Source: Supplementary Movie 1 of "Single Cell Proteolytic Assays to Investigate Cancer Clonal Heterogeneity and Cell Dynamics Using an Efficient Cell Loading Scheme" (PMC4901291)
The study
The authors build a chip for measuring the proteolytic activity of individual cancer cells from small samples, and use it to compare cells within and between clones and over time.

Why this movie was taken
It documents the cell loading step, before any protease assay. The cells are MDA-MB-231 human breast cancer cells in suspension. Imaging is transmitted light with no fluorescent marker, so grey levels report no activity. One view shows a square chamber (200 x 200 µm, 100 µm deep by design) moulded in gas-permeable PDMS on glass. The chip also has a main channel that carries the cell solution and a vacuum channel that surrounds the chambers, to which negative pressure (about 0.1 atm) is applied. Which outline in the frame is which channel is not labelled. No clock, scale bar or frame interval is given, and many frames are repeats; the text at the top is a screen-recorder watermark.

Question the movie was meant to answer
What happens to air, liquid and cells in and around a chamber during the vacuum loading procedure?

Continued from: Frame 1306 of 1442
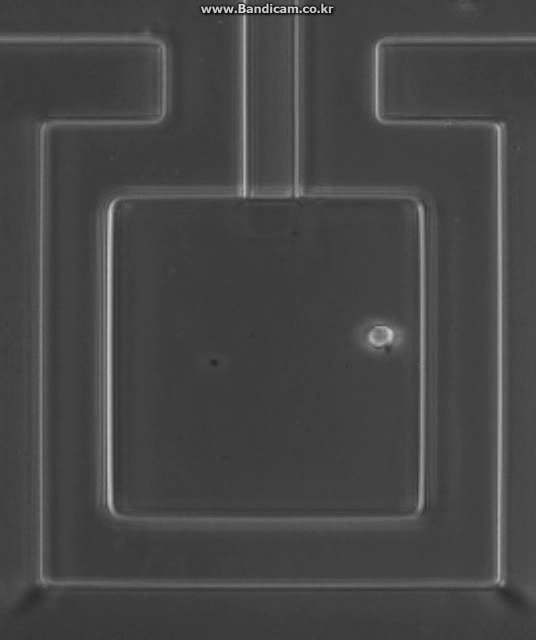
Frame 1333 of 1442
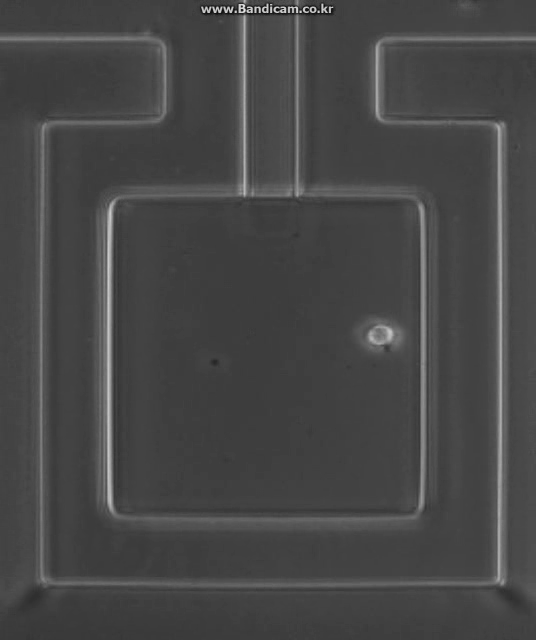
The chamber stays full and under pressure, and it still holds its single cell. Its walls bow further outward until about frame 1318, when it is roughly 2.8 µm wider than at rest, then relax slightly to about 2.4 µm. The neck has widened as well, by about 1 µm. Pressure in the main channel therefore probably rises and eases while solution is being driven along it. The faintest specks move outward with the swelling, and at least one comes back by about 2 µm as it eases, so a full dead-end chamber still breathes a little medium through its neck because PDMS is soft. The speck near the mouth shifts only about 1 µm.

The cell and the larger particle do not follow this to-and-fro, as expected for objects resting on the floor, where flow is slowest. The cell keeps its round outline, bright rim and attached dark bump. It has not visibly spread. In other work, MDA-MB-231 cells usually take tens of minutes or longer to spread, so with an unknown frame interval this roundness says little about viability or attachment. No air reappears where the bubble vanished, and no second cell has entered.

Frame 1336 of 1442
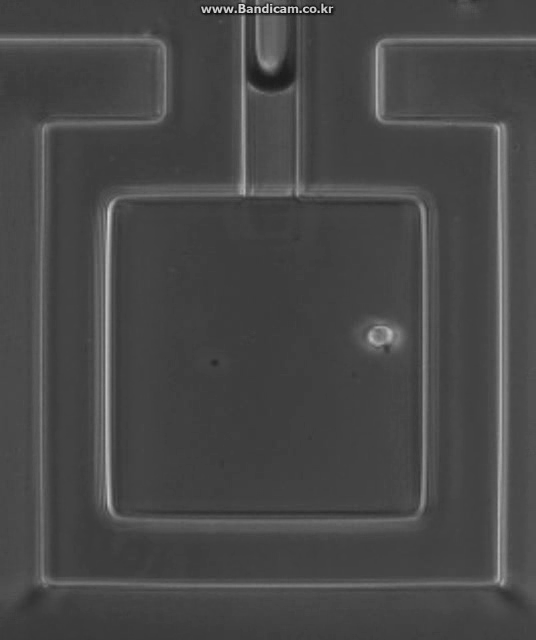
Air is now coming back from the main-channel side of the neck, probably because the column of cell solution has been driven past this chamber and air follows behind it. An air finger with a rounded nose has pushed roughly 60 µm into view within about two frames, to about 70 µm short of the mouth. Its nose bulges toward the chamber and its flanks are dark, as expected if medium still wets the neck walls and corners.

The pressure behind it is higher than before: the chamber widens by a further 2 µm or so, to about 4.4 µm wider than at rest, with its walls bowed outward, and the neck widens too. The visible finger would displace medium equal to about 5% of the chamber if the neck is as deep. Widening of the walls could take perhaps a third of that, with bowing of the roof or leakage back along the wet corners taking the rest. Several faint specks moved a few micrometres away from the neck, so some medium did enter.

The cell and the larger particle stay put, supporting the idea that both rest on the floor.

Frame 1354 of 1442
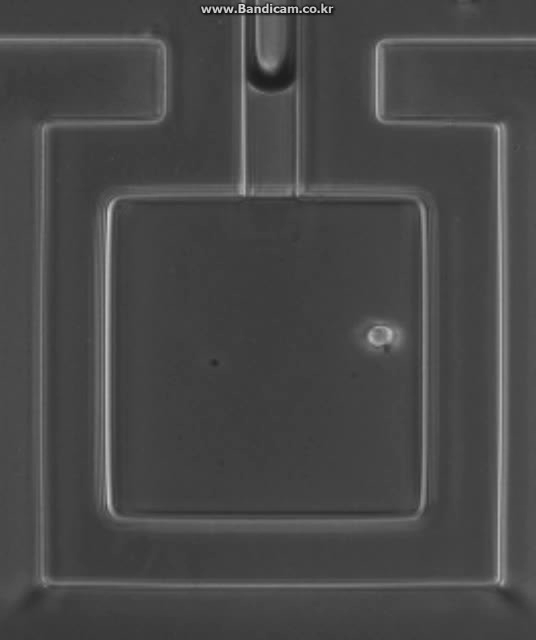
Nothing new can be read about the system here, because the movie holds the same picture from the moment the air finger appears. The finger's nose, the bowed chamber walls, the cell and the particle coincide exactly, so the stillness is not evidence that the finger has stopped or that flow has ended.

The held state is still informative. The chamber is full and swollen by pressure, with one round cell inside, and air occupies the neck down to about 70 µm from the mouth. The nose bulges toward the chamber, so the medium wets the neck and capillarity should help retain the plug. A standstill is plausible, since the chamber behind the plug is a dead end full of nearly incompressible medium, which could yield only through flexing PDMS, leakage along wet corners or slow evaporation. If the neck is as deep as the chamber, the plug adds only about 6% to the chamber's roughly 4 nL. Air in the neck and channel should largely isolate this chamber from its neighbours, but corner films could still connect them, and neither is tested here.

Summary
The chamber is a dead-end trap that loads MDA-MB-231 cells passively. Air most likely leaves through the PDMS toward the vacuum channel, and medium flows in through the neck carrying cells. No clock is given, so times are frame numbers. Medium reached the mouth by about 121 and waited there. The vacuum-channel outline drew outward at about 142-154, probably marking suction on; the meniscus then bulged, broke through by 196 and was drawn along walls and corners by capillarity. It wrapped the air into a bubble, which snapped off the side wall by 346 and the far wall by 487. One round cell came down the neck from about 352, entered at about 380, drifted toward the far wall and stopped near 570. The bubble covered about 21% of the chamber area at 817 and under 1% at 1204, and vanished by about 1230. The outline relaxed at about 1285-1303, probably suction off. The chamber then swelled under pressure at 1306, and further at 1336 as an air finger entered the neck. The cell stayed round and in place. From 1336 the movie holds one picture.

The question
The movie answers it partly. It clearly shows that trapped air shrinks to nothing, medium replaces it and one cell enters with the liquid. The cell's slowing as the stream widened and the particle's curved path after the bubble support transport by flow. Medium waited at the mouth before suction and advanced after it, a brief internal comparison, and complete disappearance rules out compression alone. Escape through PDMS is the best explanation, as in other vacuum-driven dead-end channels (PMC6723763), but gas crossing the wall is not seen, some air may have dissolved, and there is no full vacuum-off control. Chamber swelling and returning air fit the caption's statement that solution is next driven downstream. Complete isolation, filling rate and loading statistics cannot be judged.

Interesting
1. The cell held its place while medium still moved nearby (643-1030) and while the chamber swelled by up to about 4.4 µm (1306-1336), although faint specks moved. It has probably settled and may have begun to adhere. Confidence: moderate for settling, low for adhesion. Test: focus through depth, then apply gentle flow pulses with and without integrin-blocking antibody.

2. A dark bump stayed beside the cell from 484 onward. Attached debris seems likelier than a bleb or apoptotic fragment, and debris or a damaged cell could add protease not typical of a healthy one. Confidence: low to moderate. Test: membrane dye, annexin V and propidium iodide, then compare protease readings.

3. Fine grain under the air, absent from wetted areas, is probably condensed water vapour. If vapour also escapes through PDMS, a roughly 4 nL chamber could become hyperosmotic and stress the cell. Confidence: moderate for condensation, low for stress. Test: follow a sealed-in inert dye's concentration and cell volume with suction on and off.

